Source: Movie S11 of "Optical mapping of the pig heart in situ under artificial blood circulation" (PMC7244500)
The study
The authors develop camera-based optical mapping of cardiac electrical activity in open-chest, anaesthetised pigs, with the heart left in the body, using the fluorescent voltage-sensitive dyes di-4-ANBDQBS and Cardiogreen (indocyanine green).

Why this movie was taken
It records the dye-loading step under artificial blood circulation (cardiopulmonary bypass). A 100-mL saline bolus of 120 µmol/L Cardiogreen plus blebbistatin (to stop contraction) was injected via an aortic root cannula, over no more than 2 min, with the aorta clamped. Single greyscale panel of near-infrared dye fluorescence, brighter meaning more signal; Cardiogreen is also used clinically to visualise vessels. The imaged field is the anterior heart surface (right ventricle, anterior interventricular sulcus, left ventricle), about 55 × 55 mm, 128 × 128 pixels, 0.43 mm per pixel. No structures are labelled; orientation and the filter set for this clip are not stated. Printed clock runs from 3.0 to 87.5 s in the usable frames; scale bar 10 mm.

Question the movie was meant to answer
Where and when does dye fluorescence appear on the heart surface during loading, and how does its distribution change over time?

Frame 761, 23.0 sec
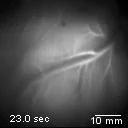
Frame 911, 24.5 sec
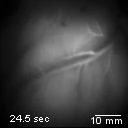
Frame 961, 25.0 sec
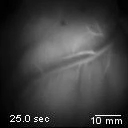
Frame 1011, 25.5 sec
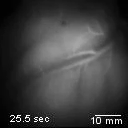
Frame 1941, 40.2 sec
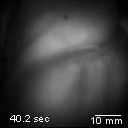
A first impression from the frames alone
Arteries carry dye-poor fluid for more than 40 s, then a second dye wave appears and ends within about one beat. Seen: the LAD and diagonal are bright to 7.5 s and dark from 23.0 to 66.6 s, apart from a weak lightening at 60.7-61.9 s. They are bright again from 78.0 s. The LAD darkens abruptly near 84.3 s, and a faint line returns by 87.0 s. The veins cleared meanwhile, so flow probably continued with little dye. Inference: a single steady dye bolus into a clamped root does not easily give this sequence. It needs interrupted or split injection, undyed fluid entering the root, incomplete mixing, or clamp release with recirculated dye. The near one-beat cut-off favours a change at the root over recirculated dye, which should fade gradually. This would make actual dye and blebbistatin exposure intermittent.

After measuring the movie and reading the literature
Heart artery dye arrives in pulses, not steadily
In one pig's dye-loading movie the main front heart artery lit up, was darker than its surroundings in all three recordings between 23 and 66.6 s, then lit up again by 78 s and faded over about five seconds; the cause was not recorded.

What caused the pattern cannot be tested from these files: no flow, pressure, clamp or dye-concentration record was found, and this is one loading run in one animal. The pattern itself is real, with two corrections.

The movie is five recordings joined together. So 'dark from 23.0 to 66.6 s' means dark in three recordings with unseen gaps. In frames of matched cardiac phase, the left anterior descending artery (LAD) is darker than its flanks in 165 of 166 frames there and brighter in 32 of 32 frames at 78.2-83.5 s, while a control line beside it hardly changes. A second cardiac phase gives 38 of 38 and 9 of 9.

The second wave does not end in a beat. It has several peaks and fades in steps over about five seconds. Only the last step is quick, and it moves down the vessel from 83.9 to 84.5 s. The faint lightening at 61 s also moves down the vessel, as do peaks at 39.5 and 80.5 s; one at 42.9 s shows no clear direction. Thus fluid was moving in the 'dark' artery, and focus or lamp changes cannot explain it. The lower vein fades by about 31 s.

The simplest reading is uneven dye entry: a strong dose, dye-poor fluid, another dose. Tissue gains signal fastest while the artery is bright. But tissue also gains during the dark phase, the left-ventricular rates do not clearly separate bright from dark, and the second wave produces no visible vein filling before the record ends. A paused or split injection, poor root mixing and the clamp cannot be told apart. Uneven blebbistatin exposure is inference.

One rival remains open. The injected solution, about 93 ug/mL, is above the concentration at which this dye is brightest, and saline dims it while plasma brightens it. A continuous injection could glow at its diluted edges and look dark between. The long first brightness argues against it without excluding it.

Movie S10, with the other dye, keeps a bright LAD in all nine recordings, although the supplement calls staining analogous. One run each does not show that the dye is the reason.

The paper reports artery, then vein, with tissue already stained. Its Fig. S1, the only figure of this experiment, could not be displayed, so it may show the dark artery. Most likely this is a procedural irregularity seen through ordinary bolus passage: brightness at one moment is a poor guide to dose.

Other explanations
1. Concentration quenching, about 20%. One continuous injection: diluted edges glow, undiluted middle looks dark. For: 120 umol/L is about 93 ug/mL (my arithmetic), above the brightest range 8-30 ug/mL; saline roughly halves and plasma/albumin more than doubles the signal (PMC10495419). Tissue keeps brightening in the dark phase. S10, another dye, has no dark phase. Against: the LAD stays bright at least 4 s after the front, though root mixing could delay full strength; tissue gain is fastest when the artery is bright; packets need repeated dilution. Needs a tube test with the same optics; not possible here.
2. Recirculated dye after clamp release as the source of the 78 s wave, about 10%. For: clamp timing is not given and incomplete mixing could pulse. Against: fully mixed dye would be about 3 umol/L and persist; here it comes in peaks and fades. It too is uneven arterial dye, but not a new dose.
3. Focus, lamp, scaling or splice artefact, about 2%. For: joins and start transients are real, and bright/dark switches of the LAD between recordings fall in gaps. Against: the final darkening and three travelling peaks occur inside recordings, with an unchanged control line.
4. Wrong vessel (vein), under 3%. The bright line follows the arterial core and early course and darkens and brightens in two cardiac phases.

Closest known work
Nearest opened: PMC7244500 itself (same movie; reports the artery-vein-tissue order). Left as new: the dark-artery interval, travelling packets, staged second wave, and the S10/S11 difference, in one run. 
PMC11759963 (opened, passages): ICG into ex vivo arrested pig coronary ostia, with artery, myocardium and vein sequence and washout; same bolus principle, no second wave or packets in the passages read. 
PMC7698624 (opened, passages): same group's review of loading methods; no loading time course. 
PMC10495419 (opened, passages): ICG brightness against concentration and solvent; basis of rival 1; lymphatic, not coronary. 
PMC13020837 (opened, passages): ICG in blood does not brighten further above 5-10 mg/L. 
PMC8813811, PMC7905866, PMC11998401: search openings only.

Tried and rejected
My own traces failed several times. First LAD trace lay on the RV edge and gave a false null. The S10 index in a check was on the wrong line and is withdrawn; a retry failed and another was still off the LAD (LAD above control in only 10-24% of frames); an overlay-checked line gave the S10 result used. Systolic traces in a check (spot y<=18) and in a check (y18-20) missed the LAD, showing no dark/bright change; only the y17 trace, checked on the overlay, is used. A ridge index mixes in veins and served only as a guide. Proximal contrast before about 30 s was dropped because a bright vein overlaps. No flow speed is claimed: every eighth frame was kept and gated samples come in bursts. Neighbouring bands are not independent, so rank correlations are descriptive. Searches found no coronary double wave or dark-artery quenching.

